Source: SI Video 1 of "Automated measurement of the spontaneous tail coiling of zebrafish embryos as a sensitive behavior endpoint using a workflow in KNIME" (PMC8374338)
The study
The authors set up a test of spontaneous tail coiling, the earliest motor activity of zebrafish embryos, for screening chemicals for neurotoxicity. They film embryos with a simple camera on a stereomicroscope and count movements of each embryo with an image-analysis workflow in the KNIME software.

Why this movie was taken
It is the example recording supplied with the workflow's output spreadsheet. It shows 20 embryos (OBI-WIK hybrid strain in the protocol) in a glass dish, in a single view. By the protocol, embryos are about 24-25 h after fertilization, kept at room temperature for at least 30 min, clustered side by side at the centre of the dish and filmed for 1 min against a dark background. There is no fluorescent marker; embryos appear bright on black. Whether this dish was an untreated control or chemically exposed is not stated. No clock or scale bar is printed, and playback speed relative to real time is not stated.

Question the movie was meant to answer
Which embryos move during the recording, how often does each one move, and what kind of movement is it?

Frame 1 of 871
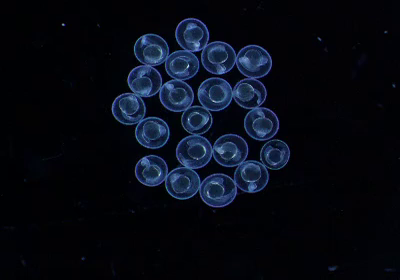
Each of the 20 zebrafish embryos is still enclosed in its chorion, the round shell whose fluid-filled space gives the body room to bend. Inside, the trunk and tail curve around the yolk, which feeds the embryo. Scattered light makes tissue and chorion bright, so posture can be read without a label.

At about one day, the spinal cord already drives the segmental trunk muscles. Known work attributes spontaneous coiling to a small spinal network: pacemaker-like interneurons with a persistent sodium current excite motor neurons through gap junctions, and the motor neurons release acetylcholine onto muscle. One side contracts and throws the tail into a coil, often alternating sides between events. This needs neither brain input nor a sensory trigger. Coiling typically peaks earlier, near 19 h, and double coils appear around 24 h as glutamatergic synapses join the circuit. A chemical that disturbs pacemaking, transmission or contraction could therefore change how often embryos coil, and how.

Here most embryos hold the tail close to the yolk, while one at the cluster's edge shows its tail curving free of it. That may be resting posture, viewing angle or part of a coil; a single frame cannot tell which embryos are active.

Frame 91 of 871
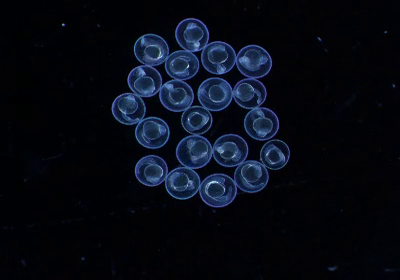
Individual embryos fire their trunk muscles at different times, and several are left lying in a new position. The small embryo at the cluster's outer edge is moving in the first frames and has turned by frame 16; the bottom and right lower-interior embryos also move then. A left-flank embryo, between the leftmost and upper-left ones, turns by 61, when the lower-right one is caught mid-coil. The lower-left and bottom embryos have turned by 76. The left lower-interior embryo contracts twice, about 18 frames apart: its tail swings and settles between 69 and 83, then its whole body reorients from 87. The new postures mostly persist, probably because a bending tail pushes on the chorion and fluid and rolls the body and yolk, which then rest as muscle relaxes.

The scattered timing fits a separate spinal pacemaker in each embryo rather than a shared stimulus, such as a knock to the dish. Others stay nearly still, including the one with its tail free of the yolk, so that is probably resting posture. The left lower-interior embryo's two contractions could be a slow double coil or two separate coils. As frame 91 arrives, the upper-left and lower-edge embryos are just starting.

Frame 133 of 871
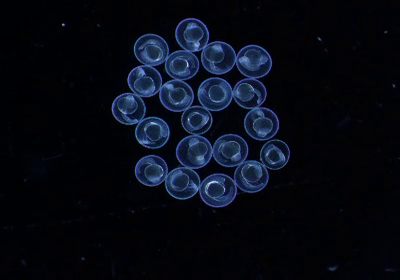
Six embryos fire within about 20 frames, while most of the clutch stays quiet. The left lower-interior embryo begins its second contraction near frame 87. The upper-left, lower-edge and right lower-interior ones are displaced at 91-93, the upper interior-right one by 97, and the upper interior-left one by 107. Such overlap could suggest a shared disturbance, but still embryos lie between them, so chance overlap of independent spinal rhythms remains likelier. The left lower-interior embryo moves first and touches both of its lower neighbours that follow, so a push or touch response is not excluded for that trio; the upper embryos are too far away for it.

The centre-left embryo starts later: it is unchanged at frame 105, its tail is displaced by 112, and the tail and trunk keep shifting until the tail lies along the chorion near 127. The upper interior-right embryo likewise turns early, then its tail emerges more gradually. This sequence suggests a brisk contraction, over in about four frames, followed by slower relaxation as the body settles in the fluid. Repeated contractions could also produce it, so these are not yet countable as single or double coils.

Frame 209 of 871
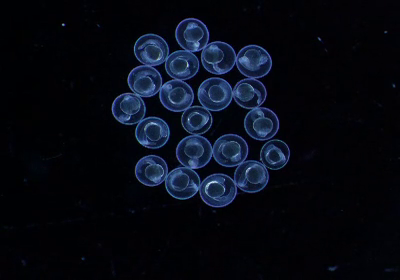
Single embryos keep firing one after another, and some are now active for a second or third time. The left-flank embryo turns by frame 146, holds its new posture, then coils again near 189. The leftmost embryo turns for the first time near 181, and the lower-right one is reoriented by 184. The interior-left and left lower-interior embryos follow by 196, and both have settled differently again by 209, the left lower-interior one with its tail pressed against the far side of its chorion.

The lower-right embryo last coiled near 59, about 115 frames earlier, whereas the left-flank one fired near 47, 135 and 189. This fits a recurring spinal drive with long, uneven pauses. When the left-flank embryo turned near 135, its touching neighbours kept their postures for at least 40 frames, which weakens the idea that contact pushes them into motion. Near 181-195 three touching embryos, the leftmost, left-flank and interior-left, did fire in sequence, so contact is not excluded.

Most of the clutch shows no turn in this interval. Those embryos may simply be between bursts, and quiet alone does not indicate impaired motor output.

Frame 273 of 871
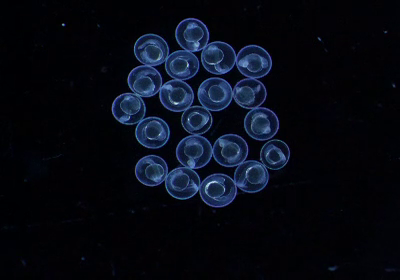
The embryo that had rested with its tail free of the yolk now coils, so its spinal motor circuit works and its long stillness was a pause between bursts. Its tail holds the same curve through frame 252, is drawn in against the yolk by 262, and re-emerges on the opposite side of the chorion by 273. Its movement has two peaks about 10 frames apart. This fits contraction followed by relaxation into a new orientation, though a second contraction would look similar.

The right lower-interior embryo is also caught mid-coil at 262 and has turned by 273, when the right-side embryo, which touches the tail-free one, is itself turning. Contact could have contributed to that last turn, but the right lower-interior embryo does not touch either, and most others stay still, so coincident independent rhythms remain likelier.

The centre-left embryo rests until 217, then fires again and settles by about 235, some 110 frames after its coil near 109. The upper-right embryo, still until 243, coils for the first time by 247 and settles by about 257.

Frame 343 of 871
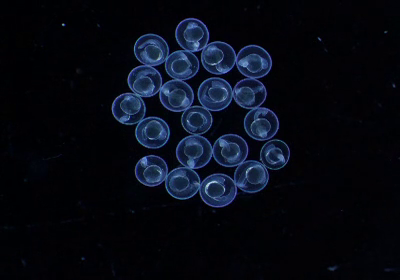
Firing now clusters in the middle of the clutch, where spinal circuits in four embryos linked by chorion contact drive coils in succession. The interior-left embryo starts at about frame 295, its upper neighbour at about 299, and the small central and centre embryos together at about 307. This order, a few frames from one neighbour to the next, strengthens the case for mechanical influence, either passive jostling or contact-evoked coiling: in other work, touch responses begin at about 21 h (PMC4179717), and movement of one embryo is thought to pass to others by contact or through the water (PMC11415484). However, other neighbours touching this group stay still, and the distant lower-left embryo starts at about 305 and extends its tail along the opposite side by 320, so chance overlap remains possible.

Outside that group, the right-side embryo finishes turning by 285 and then holds its posture. The small outer-edge embryo turns between 313 and 325, its first coil since the start, which suggests a recurring drive with a long pause. The centre embryo, coiling for the first time, settles by about 325.

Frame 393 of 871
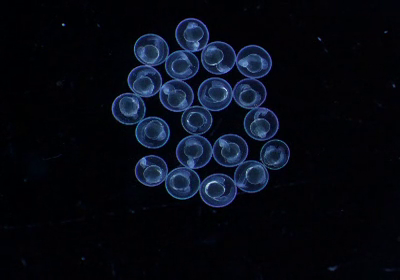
Activity has moved away from the middle of the clutch. The four embryos that turned together near frame 308 now rest, while embryos around them fire at separate times. The formerly tail-free embryo coils a second time, about 100 frames after its first: it is mid-coil at 360, turned by 368, and then settles more slowly, yet its touching neighbours keep their postures. That favours independent spinal rhythms over spread by contact, though it does not rule out contact effects in the earlier cluster.

The centre-left embryo gives the clearest brief coil: its body is displaced at 360 and almost back in its old posture by 368. A contraction followed by relaxation need not leave the body reoriented, so resting posture alone can hide a coil.

The lower-edge embryo shifts near 343 and again near 381, with rest between, so these are two bursts. The upper-left embryo turns by 368, and the leftmost and small outer-edge embryos are caught in new coils at 393. All three have moved before, with uneven pauses, so their drive recurs without a strict period.

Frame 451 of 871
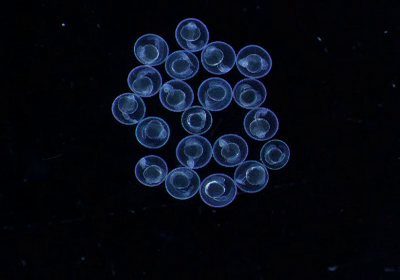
Spinal bursts continue in a minority of the clutch, and the lower-right embryo shows again that a coil can leave little trace: its head and trunk are thrown into a different posture from frame 415 and are nearly back by 432. The contraction probably ended before it could roll the yolk, so the embryo recoiled elastically as its muscle relaxed. The top embryo fires for the first time near 397. The leftmost completes the coil that began near 389, and its tail then emerges slowly.

The small central embryo is caught mid-coil at 433-435, about 125 frames after its last turn. At 437 it abruptly stops moving, and the resting leftmost, top and lower-right embryos shift in the same two frames. At 451 the centre and lower-edge embryos appear in new postures, again in one step, without the coil or the slow settling seen elsewhere; several others shift slightly. Skipped recording time best explains both jumps. The centre and lower-edge embryos therefore probably coiled unrecorded, and neither the delay between the small central and centre embryos nor any contact effect can be read here. The lower-left embryo rests throughout.

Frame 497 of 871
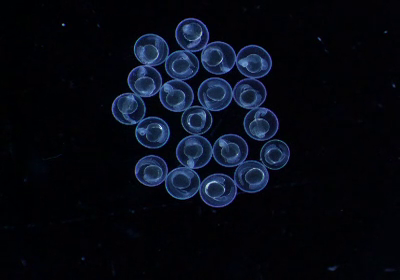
Spinal bursts recur in embryos around the edge of the clutch, while those in the middle, including the centre and small central embryos, rest. The centre-left embryo is reoriented by frame 459, settles by 469, then holds still.

The lower-right embryo is caught mid-coil at 466 and has turned by 474. Near 415 it coiled and recoiled almost to its old posture, so one motor circuit can yield either outcome, probably depending on contraction strength or repetition. Final posture is therefore a poor measure of coiling. The small outer-edge embryo, which touches it, makes a small movement from 467, but recovers its posture.

The lower-left embryo turns by 474, its first coil since about 305, so its pauses can be long. The embryos between it and the lower-right one stay still, which again favours independent rhythms.

The left-flank embryo shifts by 477 and rolls on until about 489, fitting settling or a further weak contraction. The upper interior-right embryo is displaced at 477-482 and nearly restored by 489, a brief coil. The top embryo is coiling at 497.

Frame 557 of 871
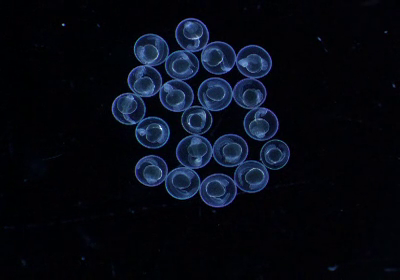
Spinal bursts now drive the lower part of the clutch, while the upper and central embryos mostly rest. The left of the two lower-interior embryos is blurred and displaced at frame 507, is still moving at 517, and holds a new posture from 527. Its movement fits either repeated contractions or one coil followed by slow rolling.

The right lower-interior embryo, which touches it, holds still until 519 and is turned at 527. Contact could have helped, but the bottom embryo starts at 527 without touching either, and its own touching neighbours keep still. Coincident independent rhythms therefore remain likelier. The bottom embryo's body and tail settle further until about 543.

The lower-left embryo moves again, clearly displaced at 519, about 48 frames after its coil at 467-471. Its previous pause lasted over 160 frames, so its spinal drive can also recur at short, irregular intervals. The formerly tail-free embryo coils a third time, with its body displaced at 533-537 and reoriented by 547. The small central embryo rests, consistent with a long pause between bursts.

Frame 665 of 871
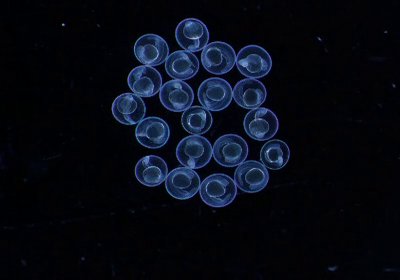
Spinal bursts recruit six embryos in turn, while most of the clutch rests. The small outer-edge embryo starts near frame 583 and has turned by 593; it then settles in a single decaying movement until about 600. The upper interior-right embryo is blurred mid-coil at 589-593 and has a new posture by 611. The lower-left embryo starts near 617, is mid-coil at 621 and settles by about 639. Its last coil began about 100 frames earlier, so this pause is roughly twice the one before.

The interior-left and left lower-interior embryos start within about two frames of each other, near 623; both are mid-coil at 629 and reoriented by 647. The small central embryo between them, touching both, keeps its posture. This argues against movement being passed through contact and for coincident independent rhythms. That embryo has shown no turn since 437, so its pause is long.

The centre-left embryo rests until 663, and a new coil is just pulling its tail in at 665.

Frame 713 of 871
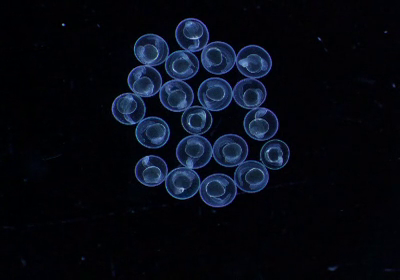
Two embryos that fired together near frame 629 now fire apart, which supports separate spinal rhythms. The left lower-interior embryo coils first: its tail and yolk are displaced at 673, it is still returning at 681, and it is almost back in its old posture by 689, as expected if the muscle relaxes before the body rolls. The interior-left embryo holds still throughout that coil, then is blurred mid-coil at 705 and still moving at 713. Their pauses since the shared coil were about 48 and 80 frames, so the shared timing was probably chance.

The centre-left embryo completes the coil that began near 665, loses its old posture by 673 and rests reoriented from about 679. The lower-edge embryo, which touches the left lower-interior one, stays quiet until 707 and is mid-coil at 709-713, too late to be an immediate response to its neighbour's coil. The small central embryo still shows no turn, and most of the clutch rests.

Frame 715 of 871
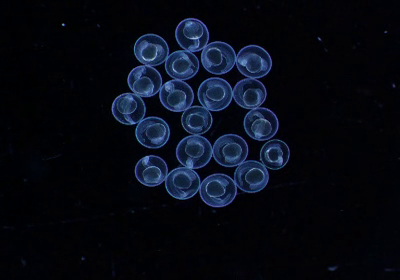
Six embryos change posture within the same two frames, probably because recording time was skipped rather than because the clutch fired together. The strongest evidence comes from the two that were coiling at frame 713: the interior-left and lower-edge embryos are mid-movement there and lie at rest, in other postures, at 715. Elsewhere a coil takes about 12-22 frames to finish and settle, so several frames' worth of relaxation is missing.

The small central, right-side, upper-left and upper-right embryos all rested at 713. At 715 the small central one has its trunk and tail placed differently around the yolk, the right-side tail has swung and its yolk shifted, the upper-left embryo has rolled over its yolk, and the upper-right one has shifted less. Nearly all of this change is complete in one step, with little or no settling afterwards, so these four probably coiled and relaxed unrecorded. The small central embryo's spinal motor circuit was therefore not silenced during its long quiet.

A shared trigger such as a knock is unlikely, because the chorions have not moved and the other embryos hold still. These turns should not be counted as synchronous coiling, and their number and order are lost.

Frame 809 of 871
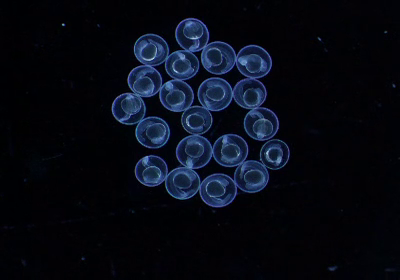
Firing is sparse again after the jump at frame 715, with six embryos starting one by one over more than 90 frames. This supports skipped recording time, rather than a lasting rise in spinal drive, as the cause of that jump.

The left-flank embryo is still at 715, swings its tail at 717 and settles by about 729, a separate coil from the turn of its upper-left neighbour across the jump. The lower-right embryo starts near 735, and the right lower-interior one, which touches it, follows near 743 and is blurred mid-coil at 746. The order allows contact to have helped, passing from the lower-right embryo to the right lower-interior one. The leftmost embryo starts near 741 without touching either, so independent rhythms still fit best; by 762 it rests with its tail curled along the opposite side of the chorion.

The upper interior-left embryo turns by 778. The small central embryo keeps its posture. All then rest until the small outer-edge embryo starts to coil at 809, more than 220 frames after its last one.

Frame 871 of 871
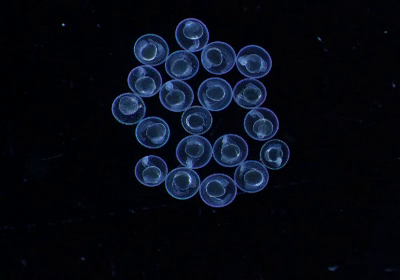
Spinal bursts resume after a short lull, and six embryos start coils before the recording ends. The small outer-edge embryo finishes its coil by about frame 825 and returns nearly to its old posture. The lower-edge embryo left of the bottom one starts near 833 and the formerly tail-free one near 837. They are far apart, and each settles over the next 15-25 frames while touching neighbours keep their postures, so independent rhythms again fit best. The left-flank embryo turns from 851 and has settled into its new posture near 861.

At 871 the upper interior-left and leftmost embryos, displaced since 863-865, are still mid-movement, and the lower-right one has just begun to shift. These three last started about 95-135 frames ago, consistent with a recurring drive. The leftmost touches the left-flank embryo, so contact could have contributed there, but not to the distant lower-right coil.

Across the movie all 20 embryos move at least once, at unequal rates, so coiling circuits work in the whole clutch. Without real-time calibration or an identified control, neither rate nor chemical effect can be judged, and single and double coils remain largely unresolved.

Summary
Each embryo coils when spinal circuits contract trunk muscle. Other work attributes this to electrically coupled pacemaker neurons with a persistent sodium current (PMC3525839), with no need for brain or sensory input. A coil throws the body within about four frames, then it recoils, or rolls with the yolk, and settles; the whole movement lasts about 12-22 frames. Firing was scattered from the start, with overlaps near 87-107. The embryo with its tail free of the yolk first coiled near 257. Four central embryos linked by contact fired in sequence from 295 to 307, then rested. Brief coils almost restored posture at 357-368, 415-432 and 673-689. Bursts passed to the edge, then the lower clutch (507-547). Two embryos overlapping at 629 fired apart at 673 and 703. Several postures jumped in one step at 437, 451 and 715, probably from skipped recording time, so pauses spanning those frames are minimum values. Sparse firing followed, with a last round from 833 to 871. Real times cannot be given without the playback rate.

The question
The movie answers this largely in frames, not in seconds. All 20 embryos move. About 75 coils are visible as continuous movements, one to six per embryo; at least six more posture changes fall in the skipped moments. The most active, with six each, are the small outer-edge (near 1, 315, 390, 468, 583, 809), left-flank (47, 135, 189, 475, 717, 851), left lower-interior (69, 87, 189, 507, 625, 673) and lower-right (59, 175, 415, 463, 735, 871) embryos. The leftmost fires near 181, 389, 741 and 865; the lower-left near 63, 305, 469, 517 and 617. The centre, right-side and upper-right embryos show only one continuous coil each. Pauses range from 18 to over 460 frames, with no fixed period. The movements fit spontaneous tail coiling with body rolling. Single and double coils remain unresolved, because relaxation can resemble a second contraction; the left lower-interior pair at 69 and 87 is the closest candidate. True rates and any chemical effect cannot be judged.

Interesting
1. Some embryos may switch between preferred resting postures. The left lower-interior embryo rests in one posture before 189 and from 527 to 623, and in another from 209 to 505 and after 645, returning closely each time. The lower-left one returns similarly but less exactly. Contraction on alternating sides, yolk weight or chorion shape could explain this. The return is clear, its cause unknown; compare chorionated and dechorionated embryos, or invert the dish, scoring the side of each coil.

2. Siblings fire unevenly, from one visible coil to six. Developmental stage or pacemaker excitability could differ, but so few events per embryo also leave room for chance. Moderately sure; film longer, stage each embryo, and record spinal calcium activity.

3. Contact might occasionally evoke movement. In other work, group-reared embryos were initially more active than separately reared ones, and transmission by contact or water was proposed (PMC11415484). Here nine pairs of coils in touching embryos started within eight frames of each other, against about 6.7 expected if each embryo's timing is shuffled, which is no clear excess. A neighbour triggered by a fifth of coils would probably have been noticed; a tenth could be missed. Low confidence; compare isolated and touching embryos, nudge chorions, and test whether silencing touch-sensing neurons removes any excess.

